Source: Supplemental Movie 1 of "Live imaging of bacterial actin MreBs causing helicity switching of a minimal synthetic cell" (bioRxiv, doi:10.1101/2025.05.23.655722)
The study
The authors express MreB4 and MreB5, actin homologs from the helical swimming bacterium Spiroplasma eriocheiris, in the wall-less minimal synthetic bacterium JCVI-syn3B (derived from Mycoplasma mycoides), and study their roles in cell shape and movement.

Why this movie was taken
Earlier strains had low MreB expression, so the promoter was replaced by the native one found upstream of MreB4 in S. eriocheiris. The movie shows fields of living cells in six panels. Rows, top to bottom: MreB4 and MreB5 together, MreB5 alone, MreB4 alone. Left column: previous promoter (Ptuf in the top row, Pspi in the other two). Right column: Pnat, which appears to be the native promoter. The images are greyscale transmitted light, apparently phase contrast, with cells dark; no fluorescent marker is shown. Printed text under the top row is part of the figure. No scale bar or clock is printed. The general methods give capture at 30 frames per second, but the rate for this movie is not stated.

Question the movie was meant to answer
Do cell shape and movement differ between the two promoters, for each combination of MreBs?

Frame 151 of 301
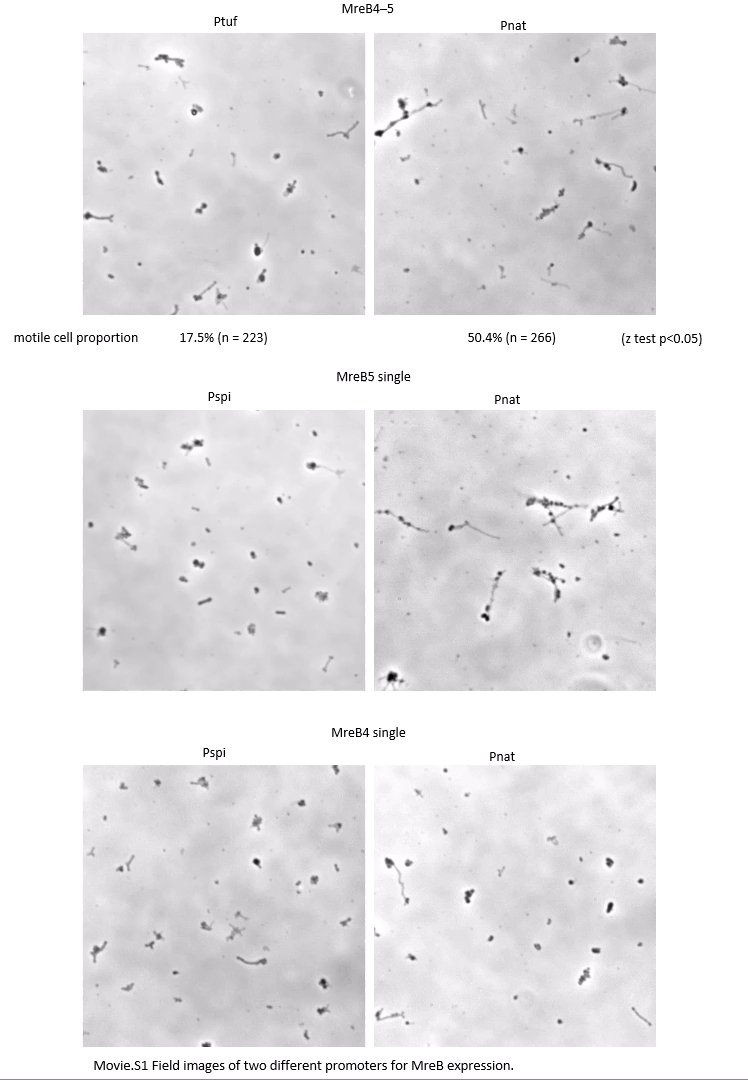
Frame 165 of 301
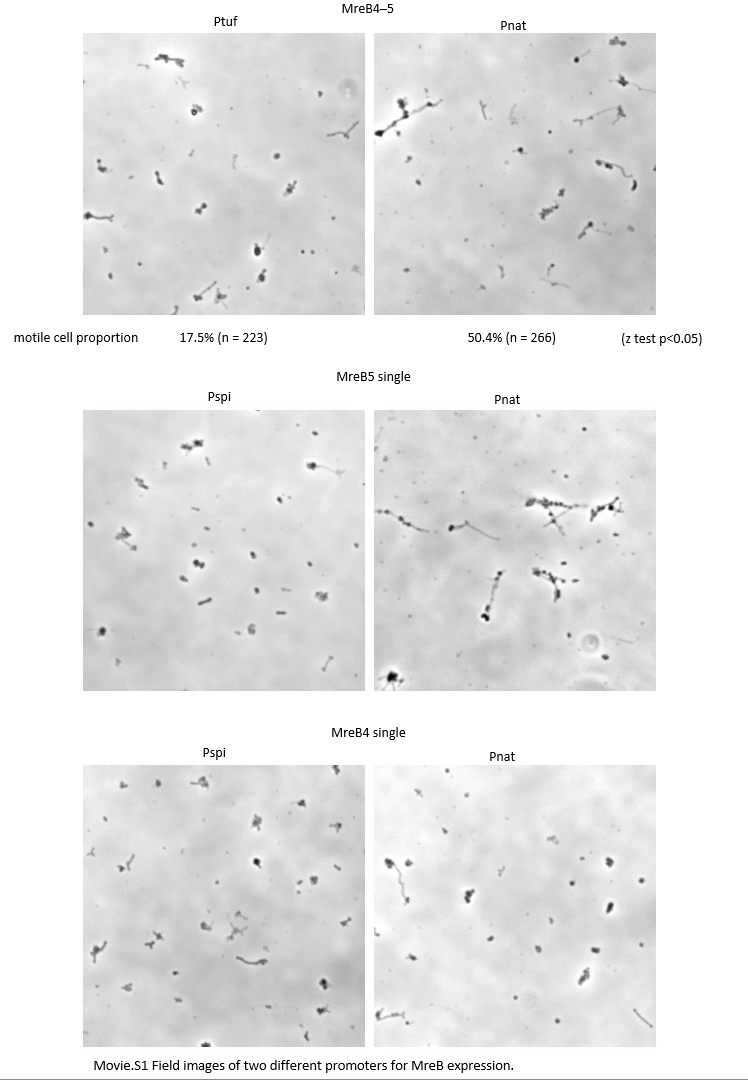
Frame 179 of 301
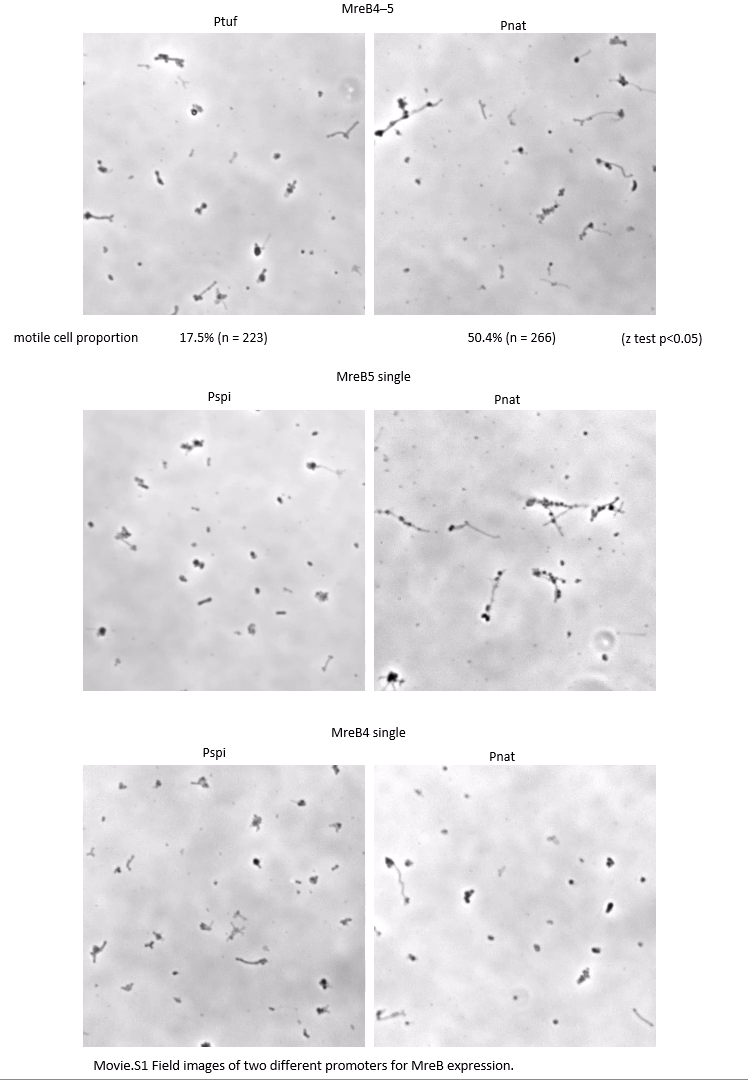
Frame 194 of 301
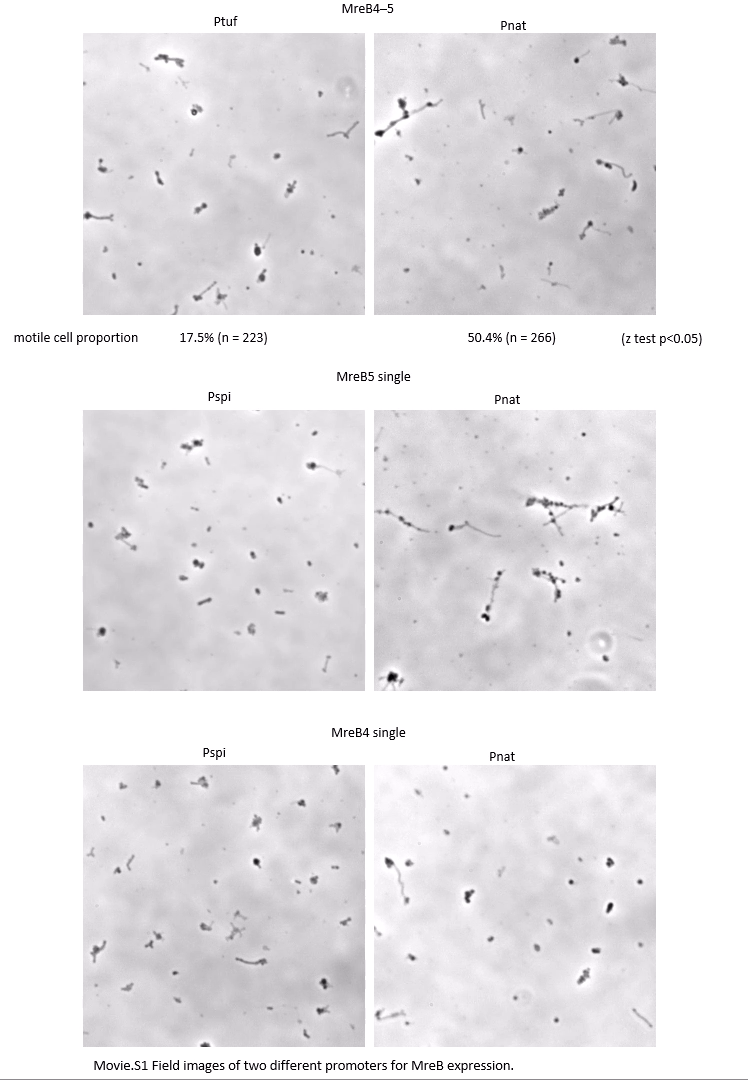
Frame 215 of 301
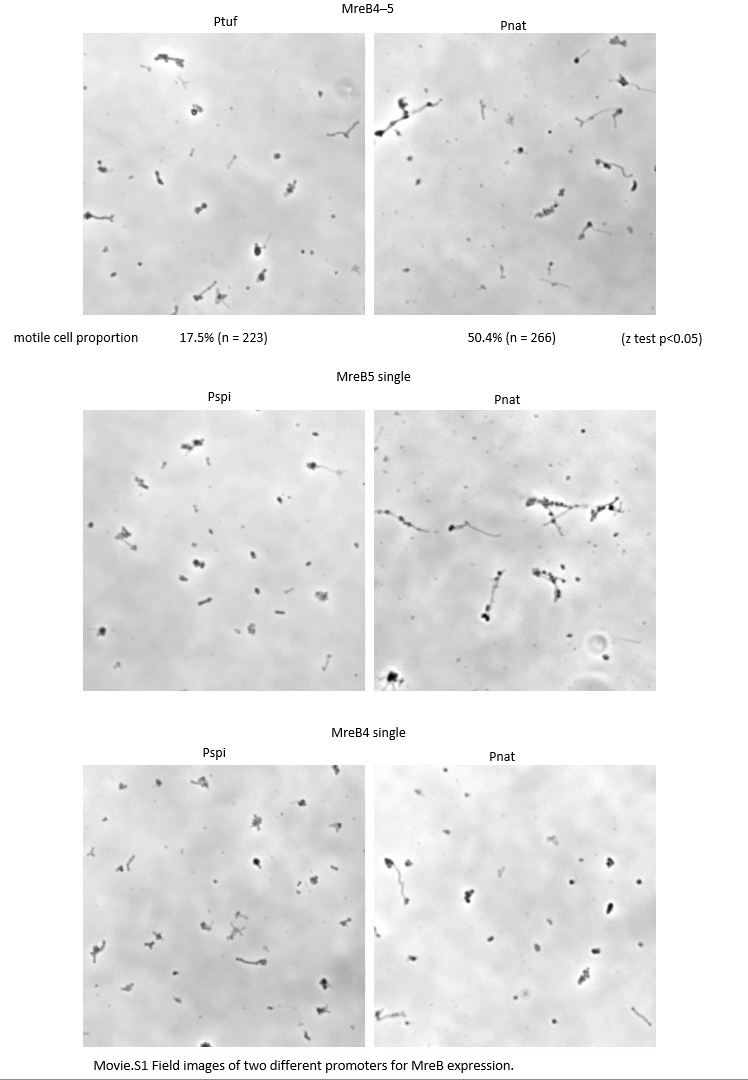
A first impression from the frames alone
Two slender cells stay paired after meeting and repeatedly line up end to end. Seen (notes 9-19): the slender cell moves about a body length, meets its neighbour at about 158-168, and then stays beside it to frame 300. During that time one partner hooks, splays and folds. The pair lines up near 233, 247, 268 and 300, and a gap at 283 closes again. Inference: a cell loose enough to travel a body length should be able to leave, so lasting contact and repeated realignment suggest end adhesion. Another possibility is an unresolved membrane tether, which would make the pair two parts of one incompletely divided cell. A tether could also have drawn the cell in, so the only apparent travel in this strain need not be swimming. Chance overlap at different depths or shared sticking to the glass remain possible.

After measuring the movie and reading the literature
Wriggling cell crosses and lingers on anchored neighbour
In one filmed encounter, a loose wriggling minimal cell drifts onto an anchored neighbour, crosses it and later lies end to end with it; no fixed end junction or tether is seen, but the contact is longer than most simulated chance encounters, so weak sticking is not ruled out.

The proposal was that two slender MreB4-MreB5 cells meet and stay joined end to end, by adhesion or a membrane tether. This is one event in one field, and none of four other movies has a comparable free cell.

What is seen. For 140 frames two separate cells are visible. The lower is held in place while its parts move; the upper is loose, bends and folds, and drifts over. Their images form one object from 161 to 281, part by 2-4 px at 282-285, and join again to 300. Frame 301 repeats frame 1 and is not evidence.

The pair is not end to end throughout. Around 184-210 and 236-242 there is a three-armed figure with a dark crossing point. The left arm holds about half of the upper cell's mass, far more than the lower cell's tail had in that place before contact, so the upper cell most likely lies across the lower. It then moves back up, and mostly from about 243 the two look like one line. Centre distance grows from 4 px at frame 226 to 15 px at 286. A junction fixed at the ends would not do this, though adhesion starting late cannot be excluded.

Does lasting contact need sticking? The evidence is divided. Without attraction, a cell with the upper cell's slow motion stays within 14-18 px in 40-71% of simulations. But when real cell shapes are used and contact must be unbroken for 122 frames, only 1.6-5.4% of runs succeed, and 4-20% of those in which the cells cross. That counts against pure chance, although this pair was selected because it stayed together. On the other side, contact does not reduce the upper cell's displacement at any lag tested, whereas a cell that appears held at one end shows a clear levelling off; position error could hide a weak restraint.

A tether was sought across the gap in 94 frames before contact. None appears, while the same test finds a thin tail elsewhere easily. A much thinner strand would be missed.

I conclude that a fixed end junction (6%) and a tether (5%) are not supported. Chance with slow motion (50%) and transient side contact or entangling (38%) remain open, because depth, chemistry and other encounters are untested. The preprint does not mention the pair, and no figure shows it. The nearest opened paper describes glass-bound cells with a rotating free part; what is left as new is a single undescribed encounter.

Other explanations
Transient side-to-side sticking, or mechanical entangling of two helices: about 38%. For: 121 unbroken frames, rare without attraction. Against: contact point moves, MSD not reduced; one event, chosen after the fact. Depth is unknown.
Fixed end-to-end adhesion: about 6%. For: lined-up look at about 243-281 and 286-300. Against: arm mass places U across L at 196-208, gap at 282-285. Adhesion beginning only at about 243 is not excluded.
Membrane tether or incomplete division: about 5%. Against: no dark line across the gap in 94 pre-contact frames (-0.17 on axis, between 0.38 and -0.80: a plain slope), where the same test gives -11.5 against about +1 on a visible thin tail. A much thinner or defocused strand would be missed.
Image artefact: about 1%; mass is conserved and still cells do not move.
Missing tests: membrane dye, electron microscopy, photobleaching, depth information, other encounters. None can be run on these files.

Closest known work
Nearest opened: PMC9710875 (passages): syn3B with Spiroplasma proteins swims, and partly glass-bound cells have a rotating free part. Same: kinking motion and held cells. Differs: no pair encounter in the passages read.
PMC13310577 (passages): published version of the source, same statement on Movie S1; no pairing in the passages read.
PMC9663586 (passages): MreBs in Mycoplasma capricolum give kinking without efficient travel and long branched cells from defective septation; a precedent for incomplete division. Differs: other host; no bridge was detected here.
PMC5289999, PMC8432965: search entries only, not opened.
Left as new: one undescribed encounter, cause unresolved.

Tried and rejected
My first version said staying near is expected by chance; that rested on the lenient centre-distance test, and the stricter shape-based tests went against it, so chance falls from 80% to about 50%. Two other candidate sites did not match the sequence. Component tracking after 160 swaps labels with a speck at x about 527, so mass subtraction was used. The Ptuf cell sought as a free unpaired comparison proved to be held at one end and serves only as a restrained control. No absolute speed is given, for want of scale and clock.

